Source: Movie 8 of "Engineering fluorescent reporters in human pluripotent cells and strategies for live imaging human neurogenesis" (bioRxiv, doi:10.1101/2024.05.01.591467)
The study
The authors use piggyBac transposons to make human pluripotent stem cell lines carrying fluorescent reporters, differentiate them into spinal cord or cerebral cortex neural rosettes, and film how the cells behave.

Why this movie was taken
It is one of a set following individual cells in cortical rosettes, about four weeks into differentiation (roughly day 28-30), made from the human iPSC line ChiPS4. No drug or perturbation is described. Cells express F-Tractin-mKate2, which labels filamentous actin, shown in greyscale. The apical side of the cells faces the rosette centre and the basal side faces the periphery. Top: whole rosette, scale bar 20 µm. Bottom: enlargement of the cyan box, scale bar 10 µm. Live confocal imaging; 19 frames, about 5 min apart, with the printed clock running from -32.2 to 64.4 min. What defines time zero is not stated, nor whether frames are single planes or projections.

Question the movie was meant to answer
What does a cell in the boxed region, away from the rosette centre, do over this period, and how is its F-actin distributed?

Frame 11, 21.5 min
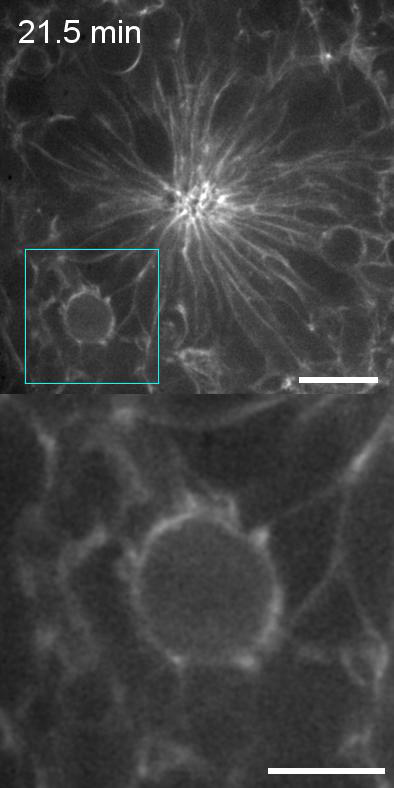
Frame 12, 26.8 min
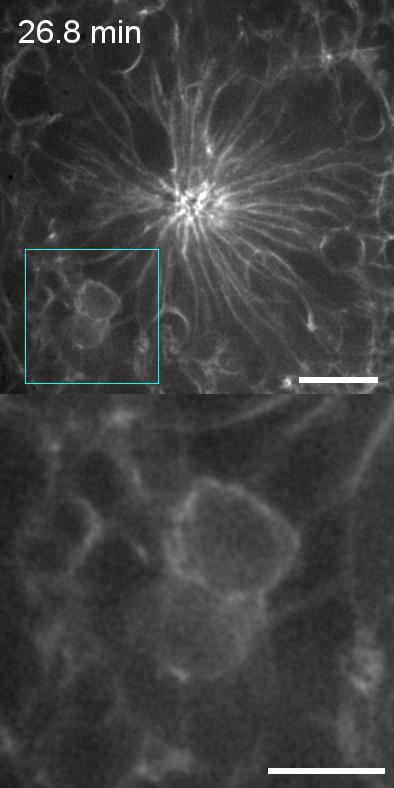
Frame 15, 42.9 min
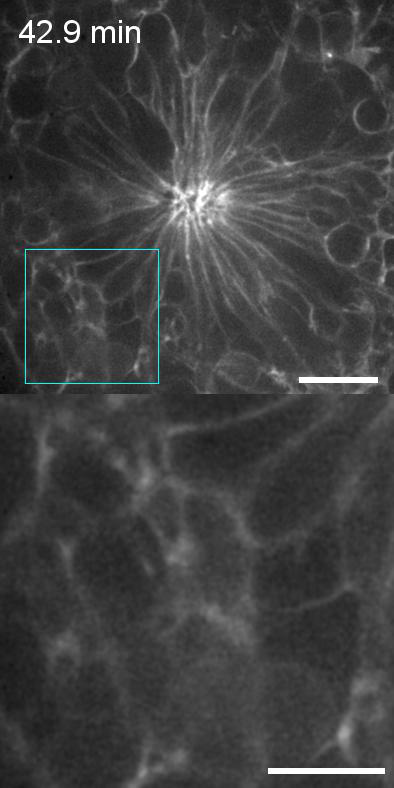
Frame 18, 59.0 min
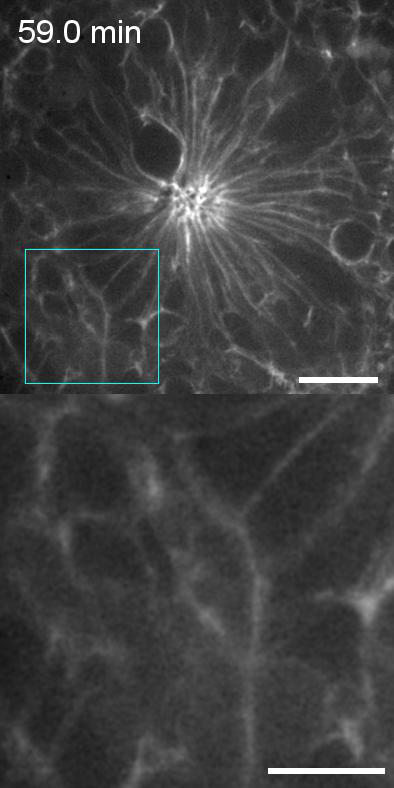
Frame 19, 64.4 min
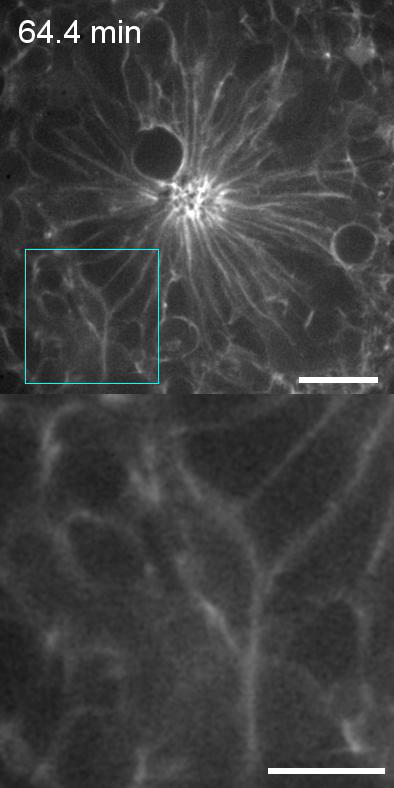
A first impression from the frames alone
Dark wedge becomes a sphere of mitotic size beside the apical surface: possibly a reporter-negative progenitor rounding to divide. Seen: a dark wedge between radial processes persists for many frames. Between 53.7 and 59.0 min it becomes a round profile about 11 by 13 µm with a curved F-actin border, brightest on its basal side, and it is still round at 64.4 min. Earlier notes favoured low reporter expression or a fluid-filled space because the interior never brightens. Established: neuroepithelial cells round up apically to divide, and transposon reporters can be silenced or mosaic. Inference: a non-expressing cell would look dark in both interphase and mitosis, outlined only by its neighbours' F-actin, so darkness does not exclude mitosis. The size matches the boxed mitotic cell, and both the apical position and the abrupt change suit mitotic rounding. A swelling vacuole, a fluid pocket, a dying cell or focal drift remain possible, and the film ends before any division.

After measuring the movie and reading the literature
A dark cell rounds beside the rosette centre
A dark gap beside the centre of a human neural rosette turns into a sphere the size of a dividing cell just before the film ends, and because two of seven similar dim spheres in a longer film visibly split in two, it is probably an ordinary dividing cell carrying little of the fluorescent actin marker, though its own division was never filmed.

The decisive test cannot be run: Movie 8 ends about 5 min after the dark body rounds, with no DNA or membrane marker and no stack. What follows is therefore an inference from appearance and from another film.

Progenitors in a neural rosette round up beside the apical centre to divide. In Movie 8 one dark wedge touching that centre is present from the first frame and becomes a sphere of 14.0 x 11.8, then 13.1 x 12.1 µm, near the boxed mitotic cell's 11.9 x 10.7 µm. Field drift and focus do not explain it. With the same measuring disc, the boxed cell brightens from about 50 to 61-66 on entering mitosis while the sphere stays at 39.5-43.3, just above the floor. A cap of actin appears on its upper, basal side, but the rim is brightest towards the apical actin, so the reader's claim about the rim is not confirmed.

Movie 4 offers a comparison. I measured nine rounded apical cells chosen by eye; seven were dim. Two of the seven became clear pairs (C, G), one became several compartments (B), and four shrank and were lost (A, D, E, F). Thus at least some dim spheres are dividing cells. The count also limits the claim: of the four darkest, none gave an unambiguous pair, and the Movie 8 sphere is nominally darker than all of them, although the two films are scaled differently. Loss of a daughter from the plane would explain shrinkage but was not seen.

A long-lived dark sphere at the edge of Movie 4, lasting about 2.5 h with no division seen, shows that round and dark does not itself mean mitosis. A normally labelled cell in prophase could also be dark, with a basal cap, but full rounding comes after nuclear breakdown. I put mitotic rounding at 0.7, and a low-reporter cell in mitosis at 0.6. Absence of reporter, and the cause of dimness, are untested.

The paper reports apical mitoses as the rule, and Fig 4C shows a grey and a dark apical sphere without remark. The line is a polyclonal pool, and the authors say they saw no silencing; nothing here proves otherwise. The nearest paper opened, on mouse cortex, already describes rounding progenitors pushing their neighbours aside.

What remains is modest: some dividing cells in this line look dim, so scoring mitoses by a bright interior could miss them. How many cannot be said. Fixed rosettes stained for mKate2 and phospho-histone H3 would decide it.

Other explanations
(1) Vacuole, fluid pocket or dying cell, about 0.15. For: near-floor interior; a very dark peripheral sphere in Movie 4 persists from about f162 to f182 (about 2.5 h) with no division seen, so round and dark is not specific; 4 of 7 dim apical spheres merely shrink. Against: apical position, basal cap, and 2 of 7 dim spheres pair. (2) Normally labelled progenitor in prophase, dark because F-Tractin is outside an intact nucleus, about 0.1. For: basal nuclear F-Tractin is reported just before envelope breakdown. Against: rounding follows breakdown by 15.6 +/- 5.2 min, by when the boxed cell had brightened. (3) Cell moving in depth or focus artefact, about 0.05: no field drift, but movement of the cell itself is untested. (4) Silencing, low copy number or escaped negative cell as the cause of dimness: not separable here.

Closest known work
Nearest opened: PMC5931692 (passages): mouse cortical progenitors rounding in M phase push neighbouring processes aside. Same: apical rounding displacing neighbours. Differs: mouse slices, not human rosettes. PMC4608579 (passages): live human rosettes with mitoses at the lumen; no F-actin. PMC2791877 (passages): F-actin basal to nuclei in zebrafish retina, but absent from the basal process in mitosis. PMC3869926 (passages): uneven reporter expression and silencing in other cell types; piggyBac held expression there, which argues against easy silencing. PMC13606736 (search opening only): silencing in iPSC neuronal differentiation with lentivirus. Left as new: only that dim dividing cells are visible in this particular line's films.

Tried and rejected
Thresholding the wedge merged it with other dark regions; areas discarded. Ellipse fits on Movie 4 were poor (inliers 0.46-0.77), so region-threshold diameters were used. Brightness ratios depend on how near a cell lies to the bright centre; they rank cells only loosely, and cross-movie comparison is unsafe because scaling differs. Earlier boxed-cell centres and radii were inconsistent; repeated with one radius. Movie 4 cells were chosen by eye, so no frequency of dim divisions is claimed. A neighbour-actin search gave no direct match.

